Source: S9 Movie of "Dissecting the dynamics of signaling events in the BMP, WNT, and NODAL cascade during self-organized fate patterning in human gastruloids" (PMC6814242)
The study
The authors grow human embryonic stem cells as confined disc-shaped colonies on micropatterned surfaces, treat them with BMP4 so that they form cell fate patterns, and measure BMP, WNT and NODAL signaling in space and time.

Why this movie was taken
It belongs to a set testing how blocking BMP signaling at different times affects WNT signaling. Here 50 ng/ml BMP4 and 200 nM of the BMP inhibitor LDN193189 were both given at 0 h. The cells (ESI017) carry GFP in the endogenous β-catenin gene. β-catenin also sits at cell-cell junctions, so only nonmembrane regions are shown, with membrane areas masked out; nonmembrane brightness (grey) is the readout of WNT signaling. One colony, 700 µm across, single panel, no printed clock or scale bar. Spinning disk confocal, 20X, 5 z-slices, every 30 min; the caption gives 2–46 h after treatment (the methods say 3–47 h).

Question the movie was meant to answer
When BMP signaling is inhibited from the start, does nonmembrane β-catenin change over time, and if so where in the colony and by how much?

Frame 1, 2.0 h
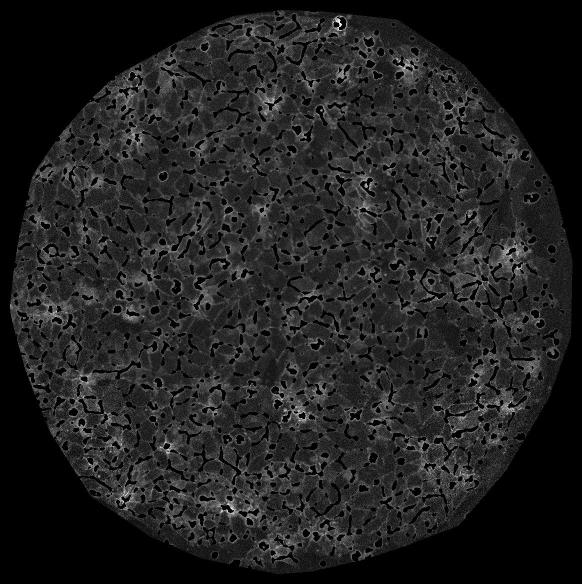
The colony is an epithelial sheet of human embryonic stem cells holding two pools of β-catenin. One links E-cadherin to actin at junctions; the other, in cytoplasm and nucleus, is normally phosphorylated by the APC/Axin/GSK3 destruction complex and degraded. WNT binding to Frizzled and LRP5/6 inhibits that complex, so β-catenin accumulates and works with TCF/LEF to switch on mesendoderm genes. Earlier work on these gastruloids shows that BMP4 signals through SMAD1/5/8, most durably at the colony edge, and induces WNT ligands, which in turn induce NODAL. Here LDN193189 blocks the BMP type I receptor kinases from the start, so the colony tests whether WNT signaling can rise without that first step.

At 2 h the cells appear to be near baseline: most interiors hold low, similar β-catenin from centre to edge, with no continuous ring of elevated signal. Small brighter patches are scattered through the sheet, somewhat more often in its outer part, and many surround masked spots where several cells converge. These are probably junction-rich contacts or crowded cells whose membrane β-catenin escapes the mask, as the faint remaining cell outlines also suggest, rather than local WNT responses. One frame cannot settle that; a sustained rise within cell interiors would.

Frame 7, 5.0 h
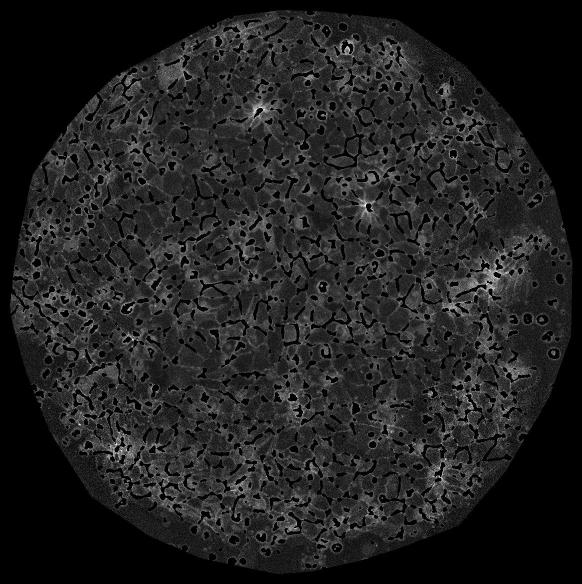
WNT signaling stays near baseline through 5 h: most cell interiors hold about as little β-catenin as before, and no continuous ring has formed at the edge. This fits an intact destruction complex, but it is weak evidence for the BMP block, since BMP-treated colonies may also show little WNT response this early.

What changes is tissue shape. Two star-shaped foci in the upper half persist and sharpen, with cell borders converging on a small masked centre. They look like rosettes whose cells narrow their apical ends around a shared point, packing junctional β-catenin together. This strengthens the earlier reading of such patches as junction-rich; many others shift or fade.

Along the lower-left margin the cells draw inward, leaving a dim, apparently cell-free strip. At the right margin, a bright patch becomes an elongated band beside a similar gap. Contractile tension at the free edge is probably crowding or stretching cells there, so this local brightness need not mean WNT activation.

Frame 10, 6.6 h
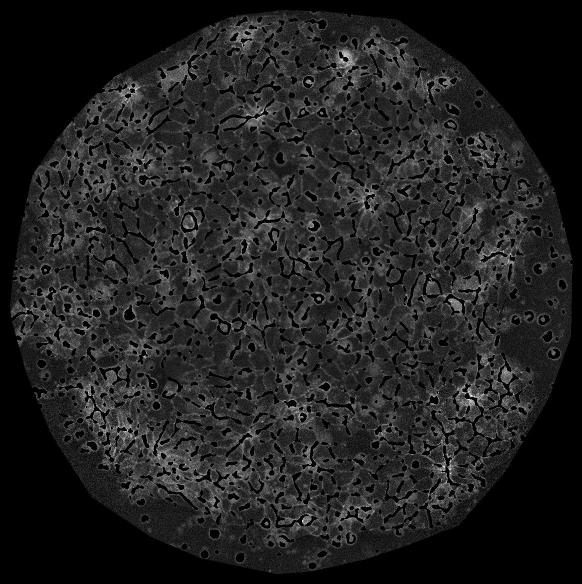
WNT signaling still shows no sustained rise: through 6.6 h, β-catenin stays low in most central cell interiors, and the brighter outer cells form separate patches rather than a continuous ring. The tissue keeps remodelling mechanically. At the lower-left margin the sheet draws further inward, and the cells behind the widened gap form a compact, brighter band, some of them elongated along the edge. Actomyosin tension there is probably crowding cells and thickening the sheet, adding junctional β-catenin that the mask misses; a small stabilised pool cannot be excluded.

The two upper rosettes lose their sharp, bright centres, so the sharpening noted at 5 h was temporary. The band at the right margin also breaks into weaker patches, while other foci brighten near the upper edge and a star-shaped one persists at lower right. This turnover within 1.5 h suits changing cell contacts better than a spreading WNT response. It remains too early to credit the BMP block with the lack of a ring.

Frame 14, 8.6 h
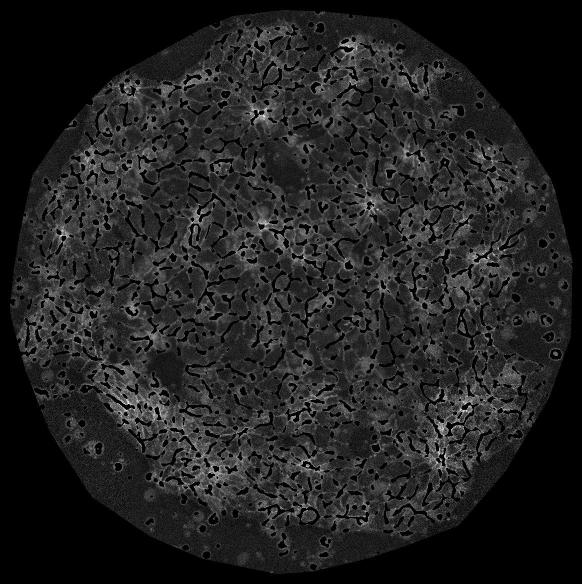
The sheet keeps contracting and is now opening inside as well as at its rim, still without a clear WNT response. At the lower-left margin, cells pull further inward and line up as thin, elongated profiles along the free edge, which suggests tension carried along that border. Just behind this bright band, a small dim spot opens within about an hour into a gap nearly as dark as the cell-free margin, then persists. A second dim area enlarges in the upper centre. These are probably holes where neighbours are pulled apart, though very flat cells could look similar. The upper-left margin also withdraws, leaving a notch.

The upper rosette that had dimmed by 6.6 h has a bright centre again, so that loss was temporary, and more star-shaped foci stand out across the sheet. Most central cell interiors still hold little β-catenin, and the brighter outer patches remain broken up and follow crowded, contracted cells. Crowding or residual junctional β-catenin explains this most simply; modest stabilisation there remains possible.

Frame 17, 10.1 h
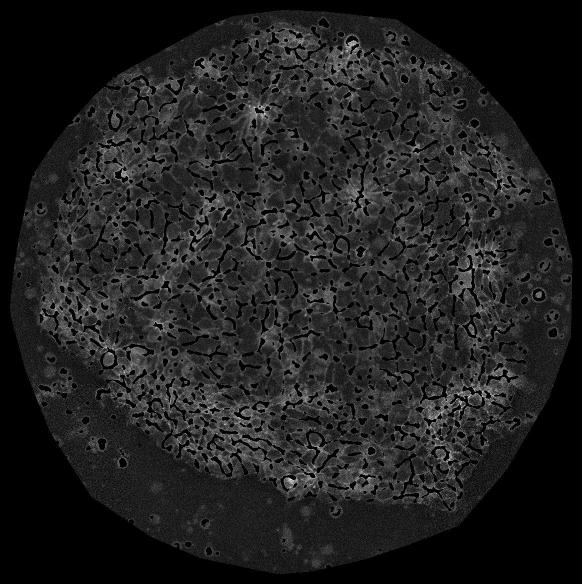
The sheet closes the gaps it had opened inside while its rim retreats in a sudden step. The dark hole behind the lower-left band shrinks within half an hour and is covered by cells by about an hour, and the dim upper-centre area roughly halves. Such quick repair suggests that neighbours spread or were pushed together over openings that tension had stretched, so these were temporary rather than lasting tears.

Most of the rim's retreat comes between 9.6 and 10.1 h, when the left, lower-left and bottom margins withdraw together and the sheet loses about 4% of the pattern area, at least twice the loss of the half-hours around it. Two sister colonies, one given BMP4 alone, also shrink fastest in this same half-hour, so a shared disturbance such as plate handling probably triggered the step on top of the steady contraction.

In the lower-left band, cells converge on a bright focus near the edge, which disperses during this step and leaves a more even, dimmer band of packed cells. The lower-right star also fades, while two upper rosettes persist. Brightness that comes and goes with cell convergence supports crowding over WNT-driven stabilisation. Most central interiors still hold little β-catenin, and there is no continuous ring, so no WNT response is evident by 10 h.

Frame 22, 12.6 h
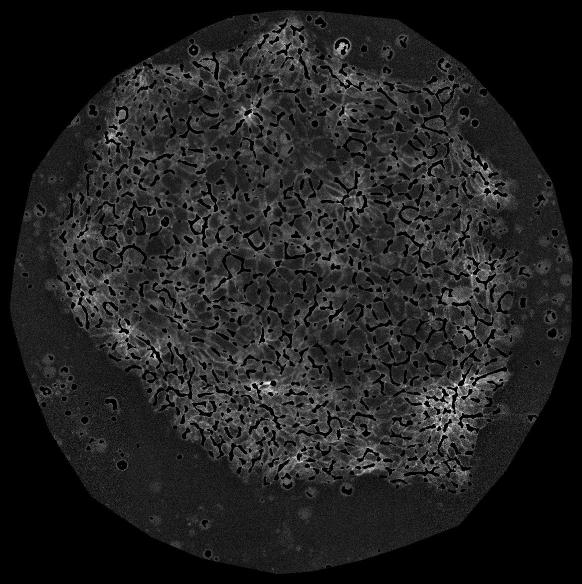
The sheet's contraction is now spreading round most of the rim and makes the colony angular, still without a clear WNT response. Only the top stays near the original boundary. Two points on the right draw in to about 60 µm inside it, while the margin between them is set further back, and the left and lower-left edges also withdraw. This suggests that a few adhesion sites resist, some of them while slipping, as actomyosin tension draws in the edge between them.

At lower right, where a star had faded by 10 h, crowded cells first form a bright band, then gather from about 11.6 h into a larger star of borders converging on one centre. The upper-left rosette dims and recovers again; the upper-right one persists. Cells between these foci show clear outlines and dark interiors, so brightness still follows convergence and crowding.

One exception is a small, evenly bright patch near the right margin that lasts throughout. It may be one or a few cells with more cytoplasmic β-catenin, or a membrane seen face-on, but it does not spread to its neighbours.

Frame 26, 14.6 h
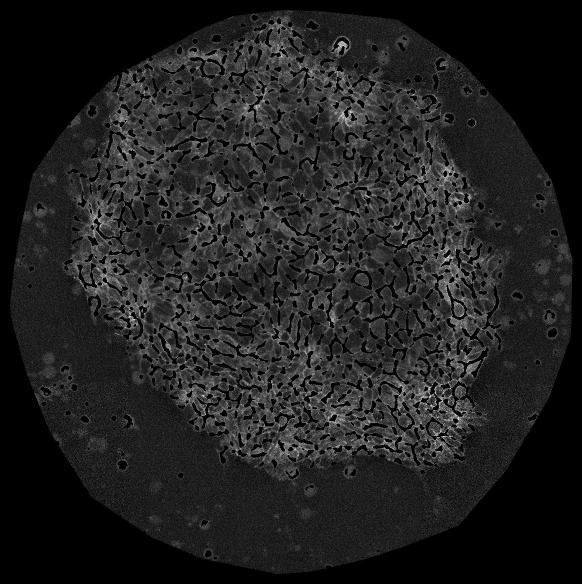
The sheet keeps contracting, and some of its remaining holdfasts are yielding. The top point stays near its old position, but the upper-right corner and the right-hand point draw inward step by step, as do the left and bottom margins. Steady retreat rather than a sudden snap suggests that adhesions there slide or are lost piecemeal under actomyosin tension.

The large lower-right star loosens within half an hour and has dispersed by about 14 h. Cells along the bottom margin first lie stretched parallel to it, then look less aligned. Meanwhile, borders converge into a new star at the left margin, an upper-right rosette brightens, and the one nearer the centre fades. Foci that dissolve this fast still look mechanical.

The evenly bright patch near the right margin loses its identity by about 13.6 h, which weakens the case for stable β-catenin accumulation there. The outer tissue is now more broadly grey, probably from crowding, though slight stabilisation is possible; central interiors stay dim.

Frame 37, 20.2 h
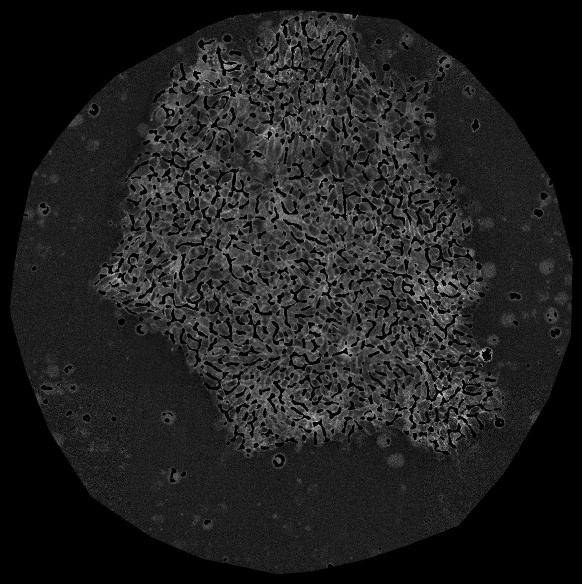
The contraction now reaches the whole sheet, down to about half the pattern, and it evens out the difference between rim and centre instead of building a WNT ring. The upper-left margin retreats most, by about 70 µm, leaving a pointed left corner with a concave edge below it, as expected where a surviving adhesion resists tension along the free border. A notch opens in the upper-left edge. The upper-right corner is drawn into a thin spike by about 17 h, while the top and lower-right corners hold or spread slightly.

Inside, the large dim cells of the centre give way, mostly by 18 h, to smaller, closely packed ones with greyer interiors, while the outer patches fade and the left-margin star disperses. Nonmembrane β-catenin above bare substrate nearly doubles in the centre since 14.6 h but stays level near the free edge. The total over the sheet does not rise as its area shrinks, so crowding of the same material explains the central greyness without new stabilisation. Loss of the outer patches also weakens the idea of stabilisation at the rim.

The missing ring says little yet about BMP: a sister colony given BMP4 alone has also contracted, and has no ring at 20 h either.

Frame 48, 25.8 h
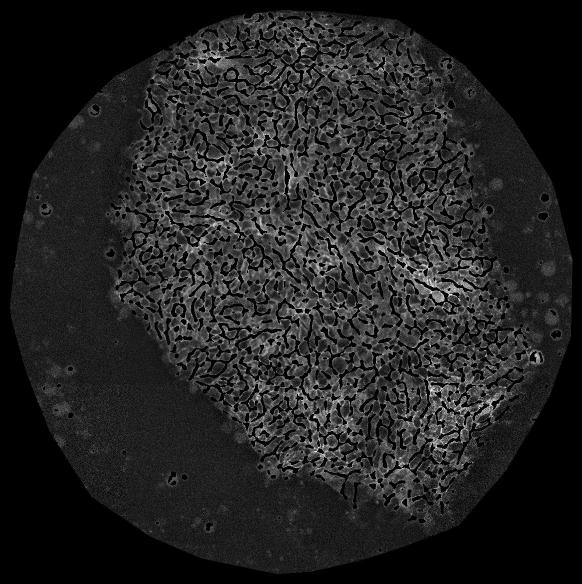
The colony switches from contraction to re-spreading over the micropattern: covered area bottoms out near 51% at about 21 h and reaches 63% by 25.8 h. The upper-left notch fills, the upper corners and right margin advance, and the lower-right corner pushes out several cell widths. There, cells align in curved streams pointing toward the corner at 21-22 h, which suggests collective movement onto free matrix. As the corner advances, the streams largely break up and many cells look larger, with clear outlines and darker interiors. Crowding from earlier contraction and continued proliferation probably help drive this, as does weakened edge tension. The left point retracts while the concave edge below it fills, straightening the border.

Local convergence continues: a central star appears and goes around 22 h, another in the upper centre draws into a slit, and stretched cells form a bright band inside the right margin. One cell in that band is evenly bright, but its neighbours do not follow.

β-catenin is now highest in the packed centre and lowest near the free edge, with no ring or inward wave. This is still weak evidence about BMP, because a sister colony given BMP4 alone is only beginning to show a faint band 100-150 µm inside its rim at 25.8 h.

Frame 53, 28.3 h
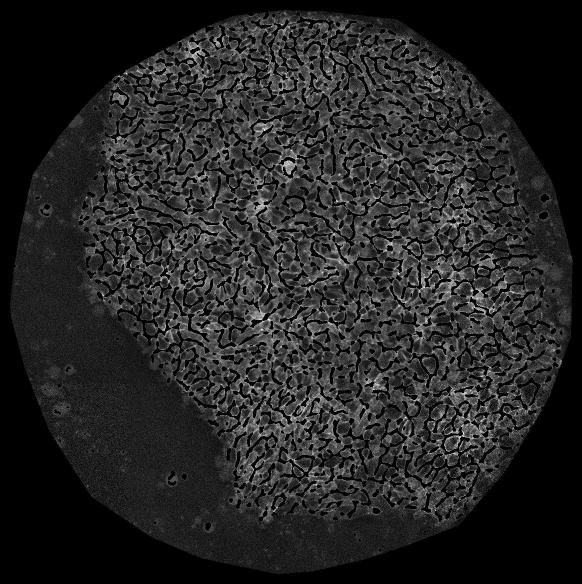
The colony is re-spreading quickly on nearly all sides, and its WNT readout stays flat. The right and upper-right margins advance steadily by several cell widths and nearly reach the pattern boundary. The left margin also moves out, and the pointed lower end broadens into a wide front. Only the straight lower-left border lags, probably because tension along it still holds cells back. Pressure from crowding and proliferation, lamellipodial crawling and lower contractility could each drive the advance.

As the sheet expands, the bright band of stretched cells inside the right margin breaks up by about 27.3 h. Its evenly bright cell is no longer distinct, so it gives little evidence for lasting stabilisation. The upper-centre slit closes into a compact bright spot, perhaps a rounding or dying cell. At lower right, a patch keeps brighter, rounded outlines with slightly grey interiors, but it does not spread.

β-catenin per area of tissue does not change as the sheet grows from 63% to 77% of the pattern, so the amount rises only in step with the area covered. A sister colony given BMP4 alone now shows a distinct band 100-150 µm inside its rim, about twice as bright above bare substrate as its outermost tissue. No such inner band forms here, which fits BMP-dependent WNT activation.

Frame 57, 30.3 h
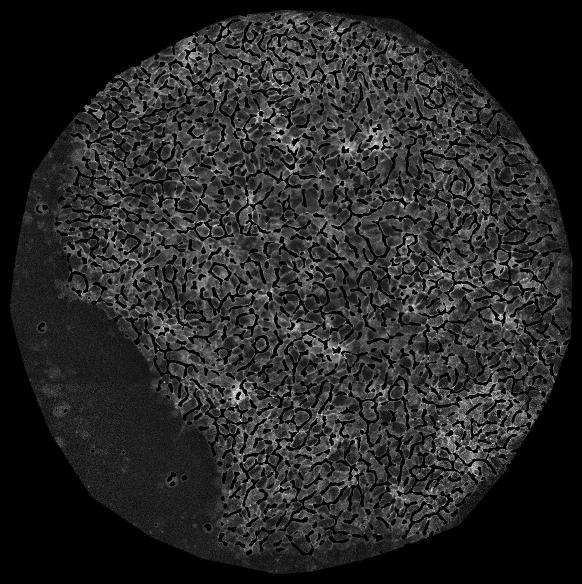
The colony keeps re-spreading and now covers most of the pattern, while β-catenin still forms no WNT band. The left front advances several cell widths, with the upper-left flank filling mainly after 29.3 h. The bottom margin pushes forward on both sides of a shallow bay, which closes by about 29.8 h. Cells behind that margin line up obliquely toward it at 28.8-29.3 h, then become less ordered, consistent with collective movement into free space. The lower-left border barely moves and becomes a concave arc between the two advancing fronts, supporting the idea that tension along it holds cells back.

Convergence also returns inside. Central foci appear, merge or shift, and by 30.3 h bright stars also stand in the upper centre, behind the lower-left border and near the right margin. The compact upper-centre spot lasts about an hour, then gives way to stars, so a contracted rosette now seems at least as likely as a dying cell.

The lower-right patch stays grey but local; crowding or slight stabilisation could explain it. Elsewhere the centre dims as its packing relaxes while the outer tissue brightens, so β-catenin becomes nearly even from about 50 µm inside the boundary to the centre. That levelling fits cells spreading outward from the crowded middle.

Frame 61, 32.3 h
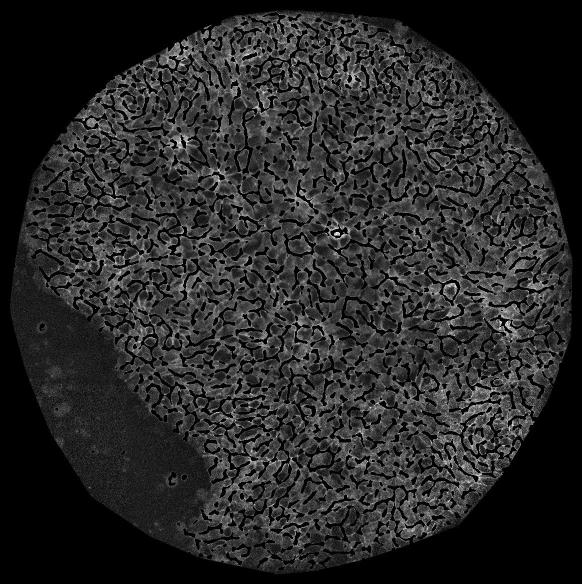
The colony closes more of the bare pattern, from about 16% to 10% of its area, and its lagging lower-left border finally advances. The left front reaches the pattern boundary by about 31.8 h and the bottom front fills its margin. Between them the concave arc moves outward by a few cell widths and straightens, but a broad bare segment more than 100 µm deep remains. Tension along that border now seems to be giving way, probably through crawling from both flanks and pressure from the sheet behind, though reduced contractility would look similar.

Inside, convergence moves around. The upper-centre stars fade by about 31.8 h, as another near the bottom peaks at 31.3 h and disperses, and smaller stars form in the upper left. The right-margin star lasts throughout. A compact bright spot near the centre at 32.3 h could be a contracted rosette or a rounded cell.

The lower-right grey patch persists, its cells drawn into curved, edge-directed streams by 31.8 h, so mechanics could explain it. β-catenin shows no bright band inside the rim and no inward wave, and its average over the tissue is unchanged, continuing the flat WNT readout.

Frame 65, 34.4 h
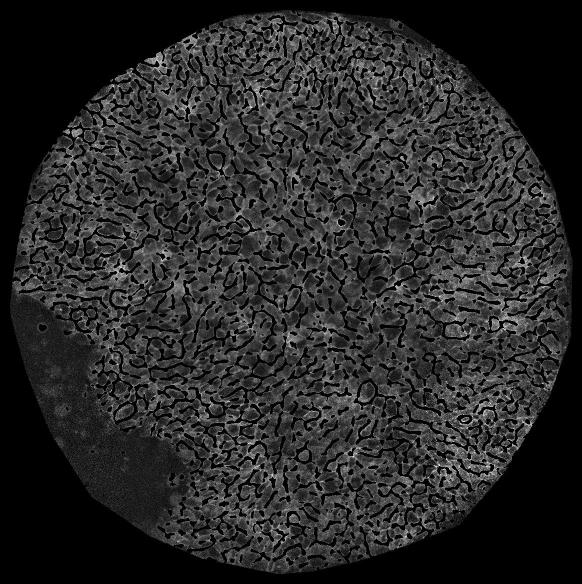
The colony keeps closing its last bare sector, now with an uneven front. The left flank slides down along the pattern boundary throughout, while the middle of the lower-left border bulges outward, mostly after 32.9 h, leaving a step and a bay below it that only start to fill by 34.4 h. Cells there probably crawl as a cohesive group, with residual tension holding the bay back.

Inside the right margin, the long-lived star breaks up by about 34 h as its surroundings become a band of cells stretched toward the edge, suggesting tension or flow in that direction. A weaker radial alignment appears in much of the outer tissue over the same hours. The compact central spot loses its brightness within an hour, leaving a small masked junction, so a relaxing rosette or an expelled cell both fit.

Central cells show clearer outlines and darker interiors, while the outer tissue is greyer, by about 40% above bare substrate just inside the rim. The outer cells are also more closely packed, so crowding and alignment could explain this; slight stabilisation remains possible. A sister colony given BMP4 alone has a far brighter band that is already moving inward by now; no such band or wave appears here.

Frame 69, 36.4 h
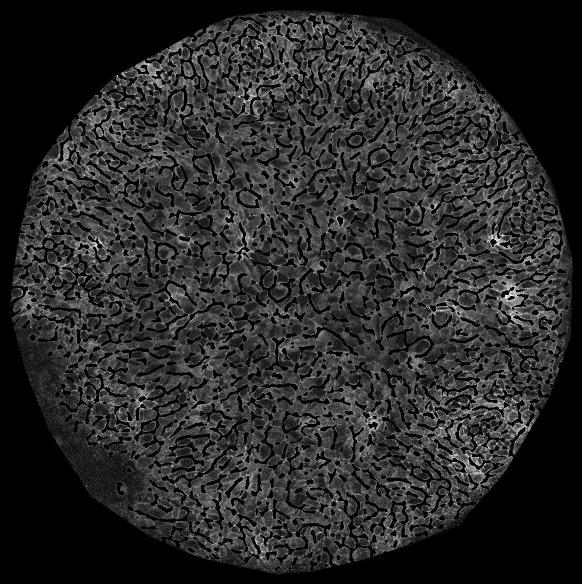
The colony nearly completes its re-spreading, as cells along the lower-left front advance in every frame and leave only a thin bare strip and a small bay by 36.4 h. The step in the front smooths out because the lagging cells catch up, moving several cell diameters in 2 h, so any tension holding them back has largely given way. Many cells behind them lie stretched toward the open edge, which suggests crawling leaders pulling followers along, though pressure from a growing sheet could add to this.

Contraction also returns locally. Inside the right margin, the band of stretched cells gathers into two bright stars between 35.9 and 36.4 h, and another star sharpens just behind the lower-left front. A focus below the centre persists from 35.9 h, while lower-right cells curl into a whorl. These sudden foci follow converging borders, so junctional β-catenin explains them best.

Interiors between foci stay fairly dim, and the newly covered edge forms no ring, so BMP-blocked WNT readout remains flat.

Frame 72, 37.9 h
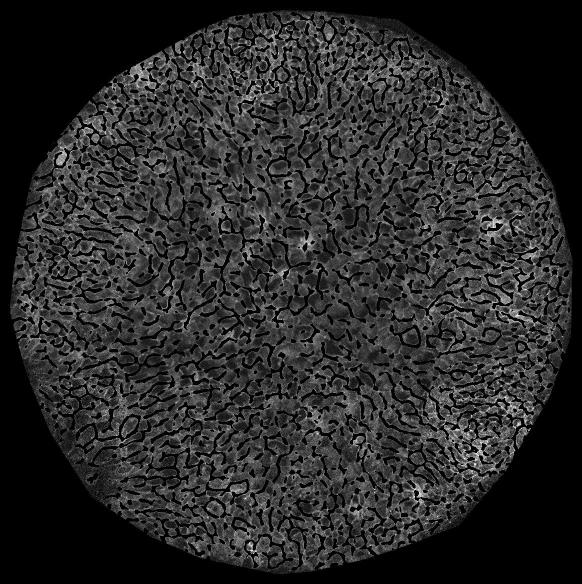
The colony all but completes its re-spreading: the lower-left front crosses most of the remaining bare bay in 1.5 h, leaving only thin dim strips there and at the upper-right rim. The front advances in every frame, closing less area each half-hour as the bay narrows, and cells behind it lie stretched toward the boundary, as expected if crawling and pressure from the sheet have overcome the border tension.

Local contraction stays brief. The stars behind the front and at the left disperse by 36.9 h, when two appear in the upper left and vanish by 37.4 h. The right-margin pair weakens and regroups, while new foci stand in the centre and at lower right by 37.9 h. Lifetimes near half an hour suit pulses of cell convergence better than β-catenin stabilisation.

The lower-right whorl remains the most persistent grey area, but stays local; crowding or slight stabilisation could explain it. Outer tissue is still moderately greyer than the centre in nearly every direction, but its cells are also packed more closely, and no bright inner band forms, so the WNT readout remains flat under BMP block.

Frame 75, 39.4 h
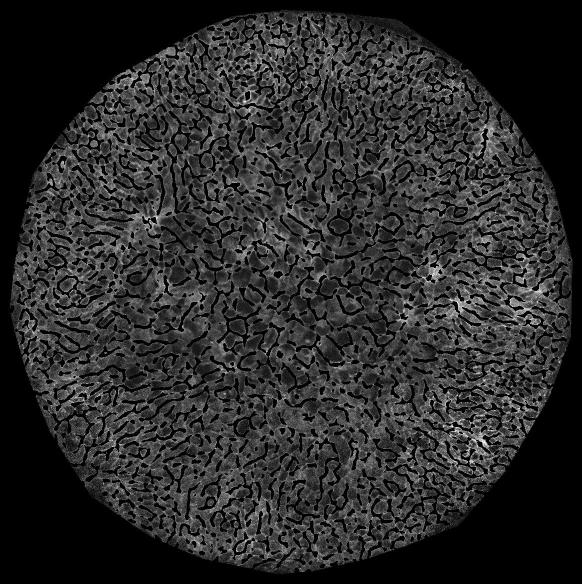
The colony finishes closing its free edge and settles into a confined sheet with a flatter centre and a denser rim. Cells fill the last lower-left bay by about 38.9 h, leaving mainly a thin dim strip at the upper right. Left and right of centre, outer cells lie stretched toward the boundary in broad streams, clearest on the right at 38.4-38.9 h, while many central cells look larger, with clear outlines and dark interiors. Residual outward flow or tension, flattening the centre and crowding the rim, probably explains this.

Contractile pulses continue: by 39.4 h the right-hand stream gathers into several foci, a left one sharpens as its brighter neighbour at 38.9 h disperses, and an upper star dims. The lower-right whorl loosens into streams by 38.9 h, then a bright focus forms there, so its greyness is tied to cell arrangement.

The outer greyness is now a shallow belt all the way round, about 1.5 times the centre above bare substrate. Masked cell borders are also about 1.6 times as dense there, so packing can account for most of it, although slight stabilisation is possible. It lies 40-120 µm from the rim and does not move inward, unlike the brighter band that BMP4 alone produces in a sister colony.

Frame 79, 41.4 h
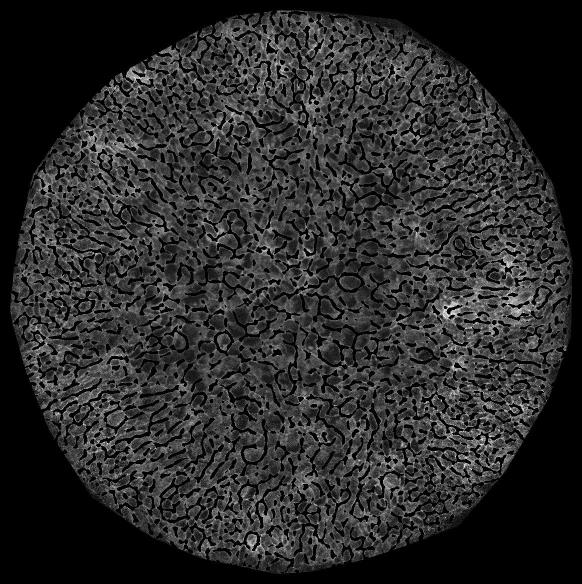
The sheet, now confined by a filled pattern, rearranges by short contractile pulses while its outer cells line up radially. Borders converge on a spot in the centre and another above it at 39.9 h. By 40.4 h several stars stand across the centre and upper half; they weaken at 40.9 h and have mostly faded by 41.4 h. Their near-synchrony may reflect tension passed between neighbouring cells, though chance is possible. The lower-right focus also disperses by 40.4 h. In the right-hand stream, early foci relax into a band of stretched cells by 40.9 h, then brighter clusters gather there again.

Outer cells point toward the rim on nearly every flank, most strongly at lower left and right, suggesting that outward pull or flow continues although little free edge is left. The centre keeps large, clearly outlined cells with dim interiors. Because the brightest β-catenin follows these brief convergences, junctional crowding remains the likeliest source. The outer belt stays shallow and in place, with no bright WNT band or inward wave.

